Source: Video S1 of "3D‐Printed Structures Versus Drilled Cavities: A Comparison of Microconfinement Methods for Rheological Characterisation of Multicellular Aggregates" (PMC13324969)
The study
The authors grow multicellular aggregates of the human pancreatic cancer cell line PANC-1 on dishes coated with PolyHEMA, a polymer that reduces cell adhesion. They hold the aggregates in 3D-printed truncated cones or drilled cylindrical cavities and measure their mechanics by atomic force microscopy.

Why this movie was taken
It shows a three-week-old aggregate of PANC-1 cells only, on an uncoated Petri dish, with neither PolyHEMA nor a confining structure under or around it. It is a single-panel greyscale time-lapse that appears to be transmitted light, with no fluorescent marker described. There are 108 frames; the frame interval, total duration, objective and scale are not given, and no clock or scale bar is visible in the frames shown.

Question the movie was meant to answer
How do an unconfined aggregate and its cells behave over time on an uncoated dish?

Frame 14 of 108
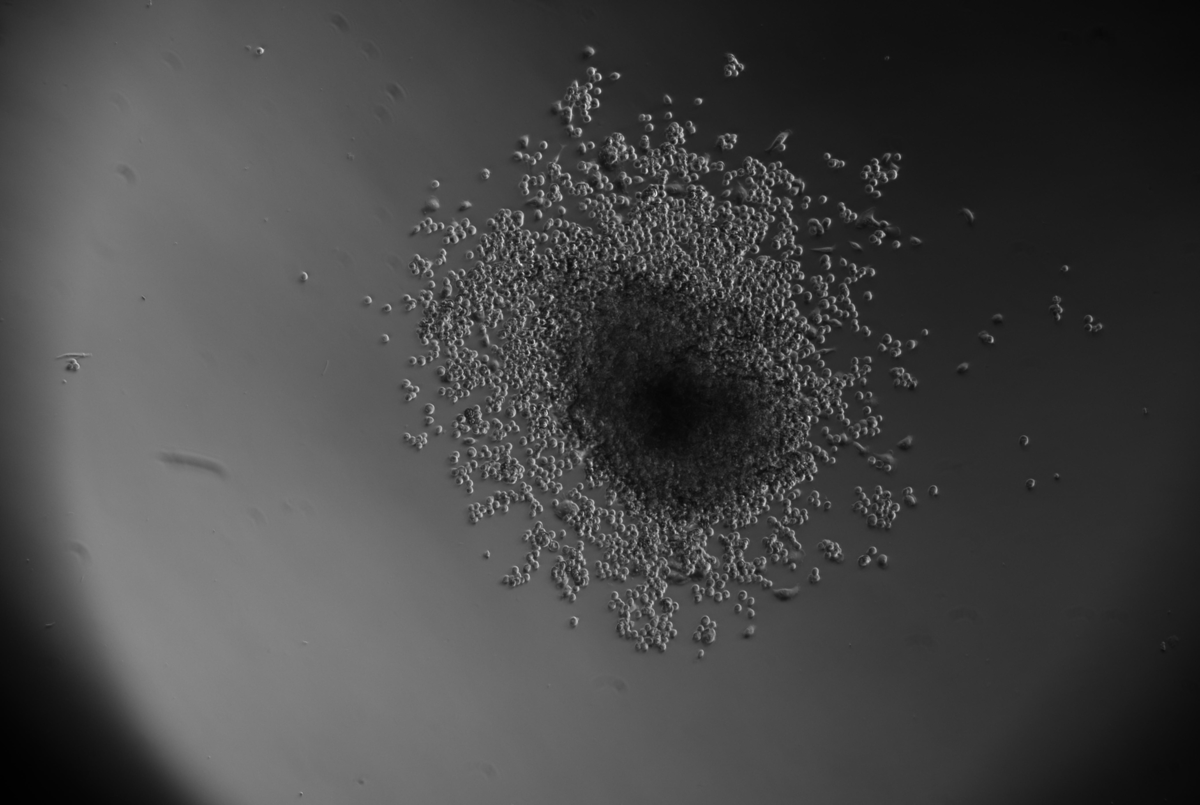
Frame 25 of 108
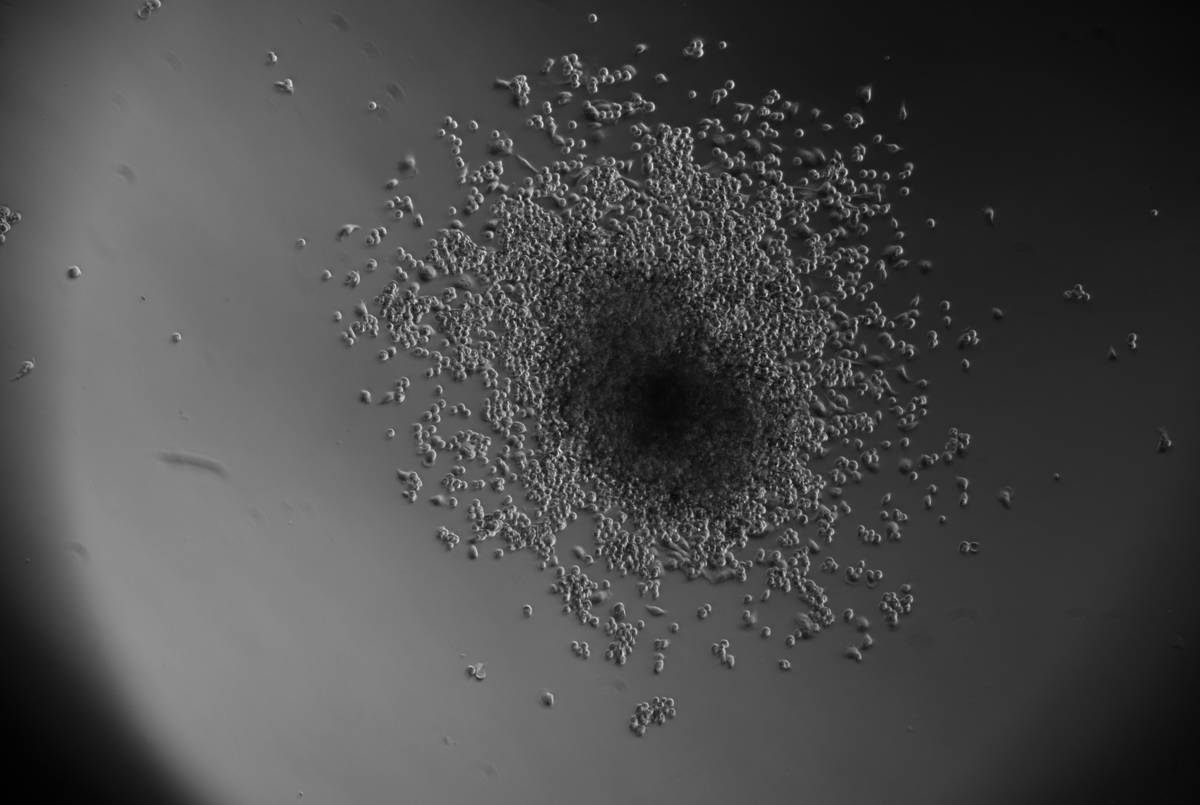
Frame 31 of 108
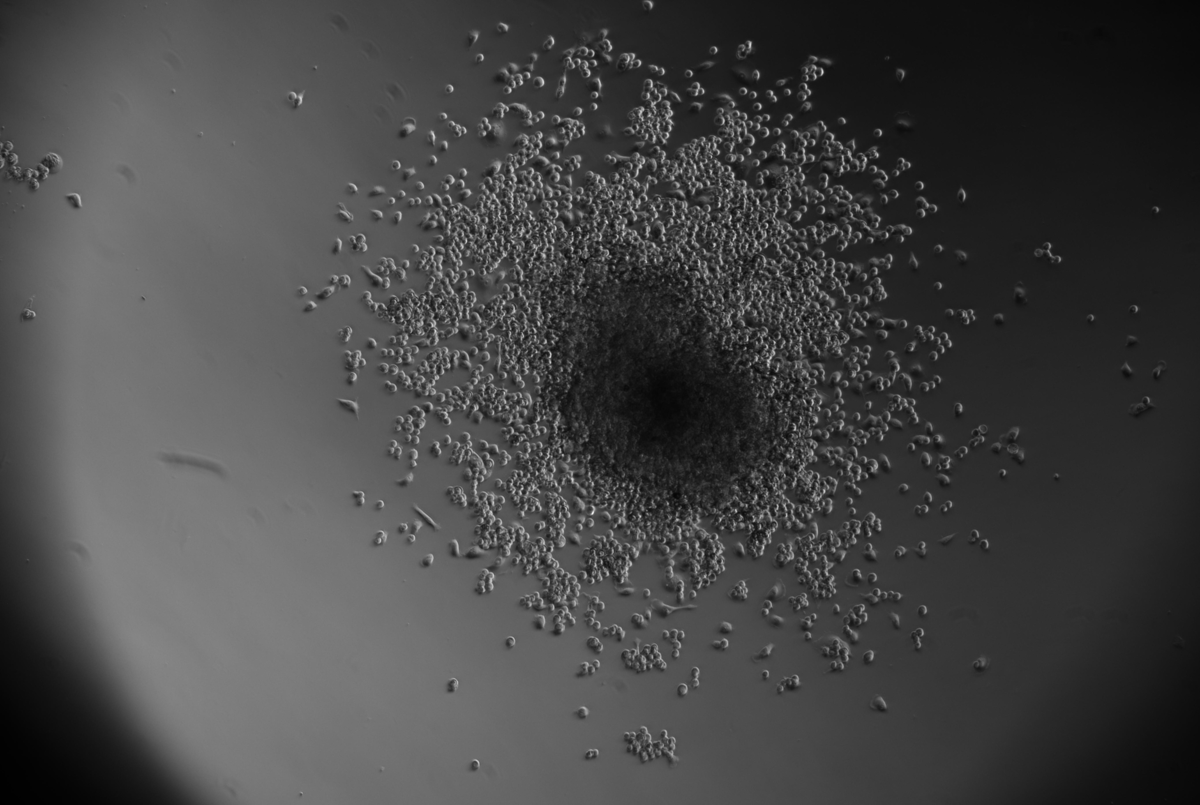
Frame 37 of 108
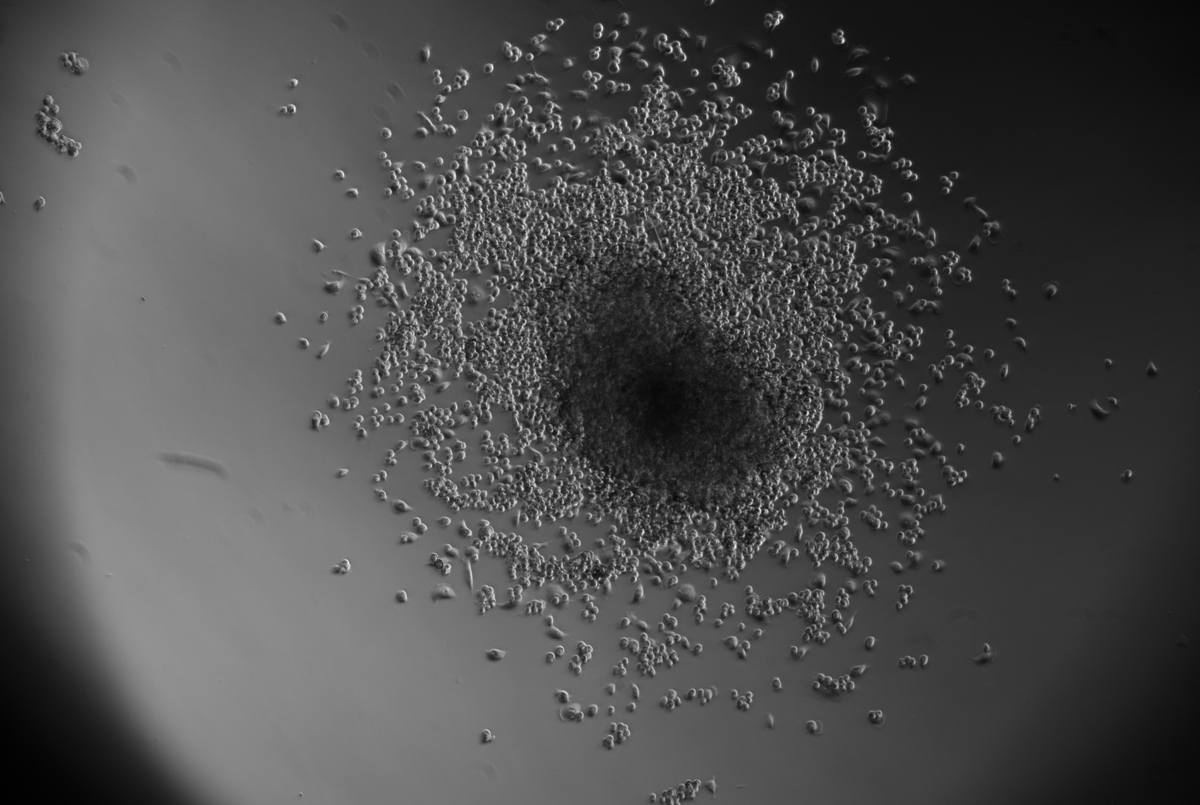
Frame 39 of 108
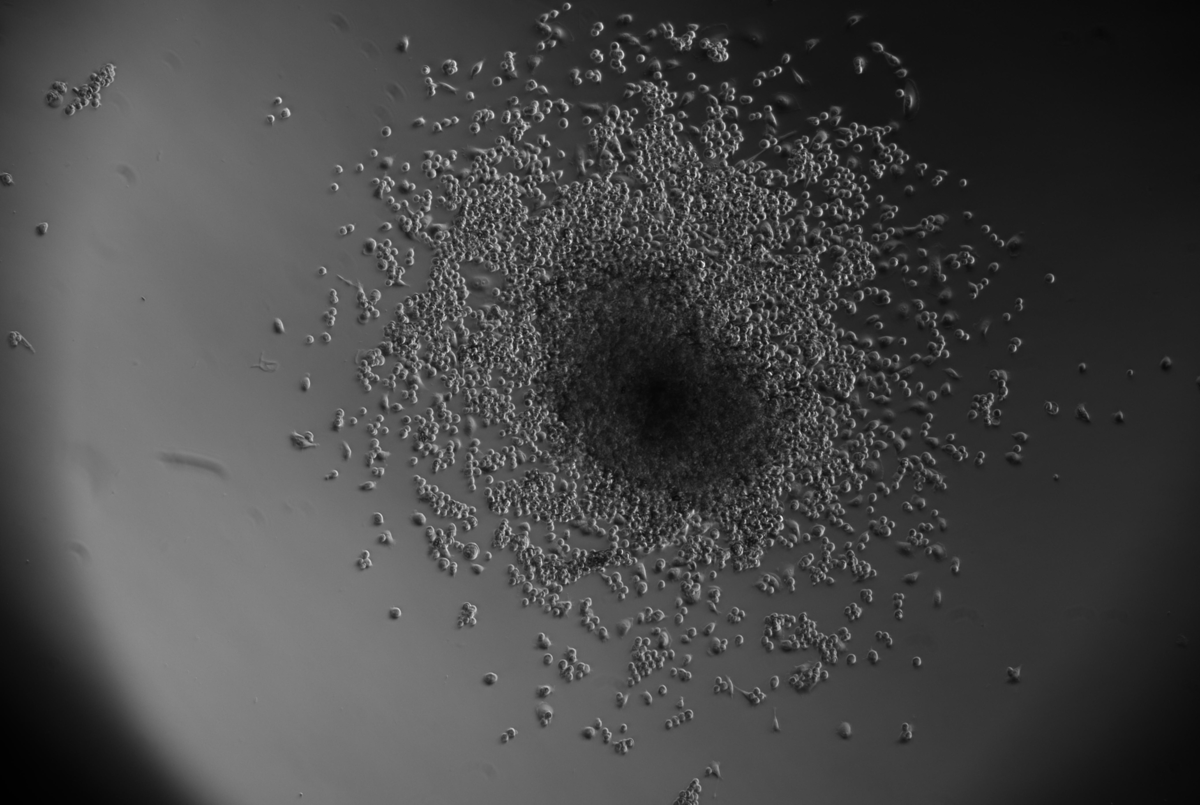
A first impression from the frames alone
The core does not visibly empty while the halo keeps gaining cells, and its outline widens and sharpens late. In the frames, the core's dark outline shrinks only early. It then holds while the halo fills and spreads, and from about frame 77 its upper lobe looks broader and better bounded, with the darkest spot staying in place. A mound that simply slumps should flatten, fade and lose its edge. Inference: division may balance loss, a jammed or matrix-bound interior from long aggregate culture may persist while only a loose outer coat leaves, or the core may be relaxing or recompacting against the crowded halo. Loss of hidden depth could also go unseen because a very dark core saturates the contrast. A dense phase coexisting with a dispersing one is not predicted by simple wetting.

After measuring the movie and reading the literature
Tumour clump keeps dense core while shedding cells
In both films a clump of pancreatic cancer cells on bare plastic keeps a dense centre while shed cells spread around it; in one film that centre lightens a little and then darkens and widens again, but in the other it spreads and thins.

What could not be tested comes first: core height, cell number, division, viability and matrix were not imaged, so every cause below is inference. There are two aggregates, one per movie.

In both, a dense core outlasts the film while shed cells spread. In S1 the core outline ends at 25,233 px against 22,099 at frame 3, while objects counted outside it triple from frame 13. A speck inside the core moves under 20 px. Its interior shows no radial flow within 50 px of the centre, by a method that does detect an injected 0.4% expansion per frame. The halo is unlike itself from frame to frame.

This stillness is not general. The S2 core flows outward early and mid-film, widens, and thins from mean OD 1.92 to 1.62. That looks like a partial slump, though S2 is dark enough to be near the detector floor.

The reader's time course also needs correcting. S1 loses core area sharply between frames 1 and 2, lightens by 16% to about frame 46, then nearly recovers. The lightening appears in 6 of 8 sectors against free background but only 4 of 8 against the halo, so glare may contribute. The late darkening is firmer: 8 of 8 and 7 of 8. Late widening is lopsided: from frames 72-78 to the end, 2 to 5 of 8 sectors widen by at least 8 px, depending on threshold, and none narrows at fixed thresholds; a half-level edge gives 5 wider and 1 narrower. The upper-left lobe widens at OD 0.5, mostly before frame 77. The edge regains its sharpness before frame 77 and then stays level.

If frames are 40 min apart (inferred from 72 h), the halo doubles in about 27 h early and 71 h late. Against a PANC-1 doubling near 50 h, early growth needs supply from the core; later growth may be division. Counts miss crowded and departed cells.

A dense cap beside dispersing cells is expected. Solid-like breast cancer spheroids partially wet, shed cells and keep a central cap (PMC12442610); coexisting phases are described in 3D matrix (PMC8564056). The source paper calls the videos dissociation and measures nothing from them, and its Figures 1, 3, 4 and 5 do not show this experiment. What remains is one PANC-1 core that regains density, in 1 of 2 aggregates: a new case of a known kind.

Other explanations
1. Late recompaction or retraction of the S1 core (about 0.1). For: darkening in 7-8 of 8 sectors under three references. Against: no inward flow at R=25-50, slight outward flow at R=75; the outline grows. An earlier, coarser run gave -0.040+/-0.027 at R=50 late, not reproduced with sub-pixel tracking (+0.033+/-0.032). Vertical motion is invisible.

2. Halo cells piling on the core flank, or the flank creeping outward (about 0.35 as contributor to late widening). For: added OD is a crescent at the left and lower-left edge; outward flow at R=75 and R=95 about 2 SE. Against: cell origin untracked, so the two cannot be separated.

3. Optical artefact (oblique shading, glare, focus, auto-exposure): about 0.35 for part of the early dip, below 0.05 for persistence. For: the dip fails with the halo reference; lopsided change under oblique light; exposure target in the supplement. Against: late darkening holds under every reference; no step in halo fine contrast near f46.

4. Matrix-bound or necrotic core: cannot tell; nothing imaged tests it.

5. Liquid-like slump: about 0.1 for S1 (no inner flow, OD regained); about 0.6 for S2 (outward flow, wider and thinner). Limit: S2 depth is near the detector floor.

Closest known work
PMC12442610 (opened in passages) is nearest: breast carcinoma spheroids spreading on coated gels. Solid-like controls partially wet, often shed single cells and retain a central cap; the core is called jammed and a barrier to wetting. Same: dense cap plus dispersing cells. Differs: cell line, coated substrate, time scale. This contradicts the claim that coexistence is unexpected. Left as new: only a longer PANC-1 example on plastic, and one aggregate whose core OD recovers, not mentioned in the passages read.
PMC8564056 (opened in passages): coexisting solid-, fluid- and gas-like phases, in 3D matrix.
PMC8378843 (opened in passages): A549 spheroids shedding cells on plastic or collagen from 4-16 h; covered radius, not core density.
PMC7281339 (opened in passages): PANC-1 leaves spheroids as single cells, in collagen.
PMC1397876 (opened in passages): ovarian ascites spheroids disaggregate on ECM; only one cancer type did so completely on collagen I.
PMC5691206 (abstract only): aggregates spreading with a surrounding monolayer.

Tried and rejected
Single-threshold core area: depends on threshold, so edge counts are given at five thresholds and a half level. Halo-ring reference as sole normaliser: the ring itself brightens. Dish-mark contrast as a stray-light check: only 2% contrast and overrun by cells. Dish-mark registration in S1: correlation 0.3 or less, unreliable; good in S2 to f41. Peak count as absolute number: overlay shows missed cells in crowds. Integer-pixel flow without a positive control: replaced by sub-pixel flow with injected expansion; recovery is near full at small shifts, R=25 and 0.4%, and lower for larger ones. First S2 areas used a box the core drifted out of; redone. Aggregate-wetting searches mostly returned liquid physics.

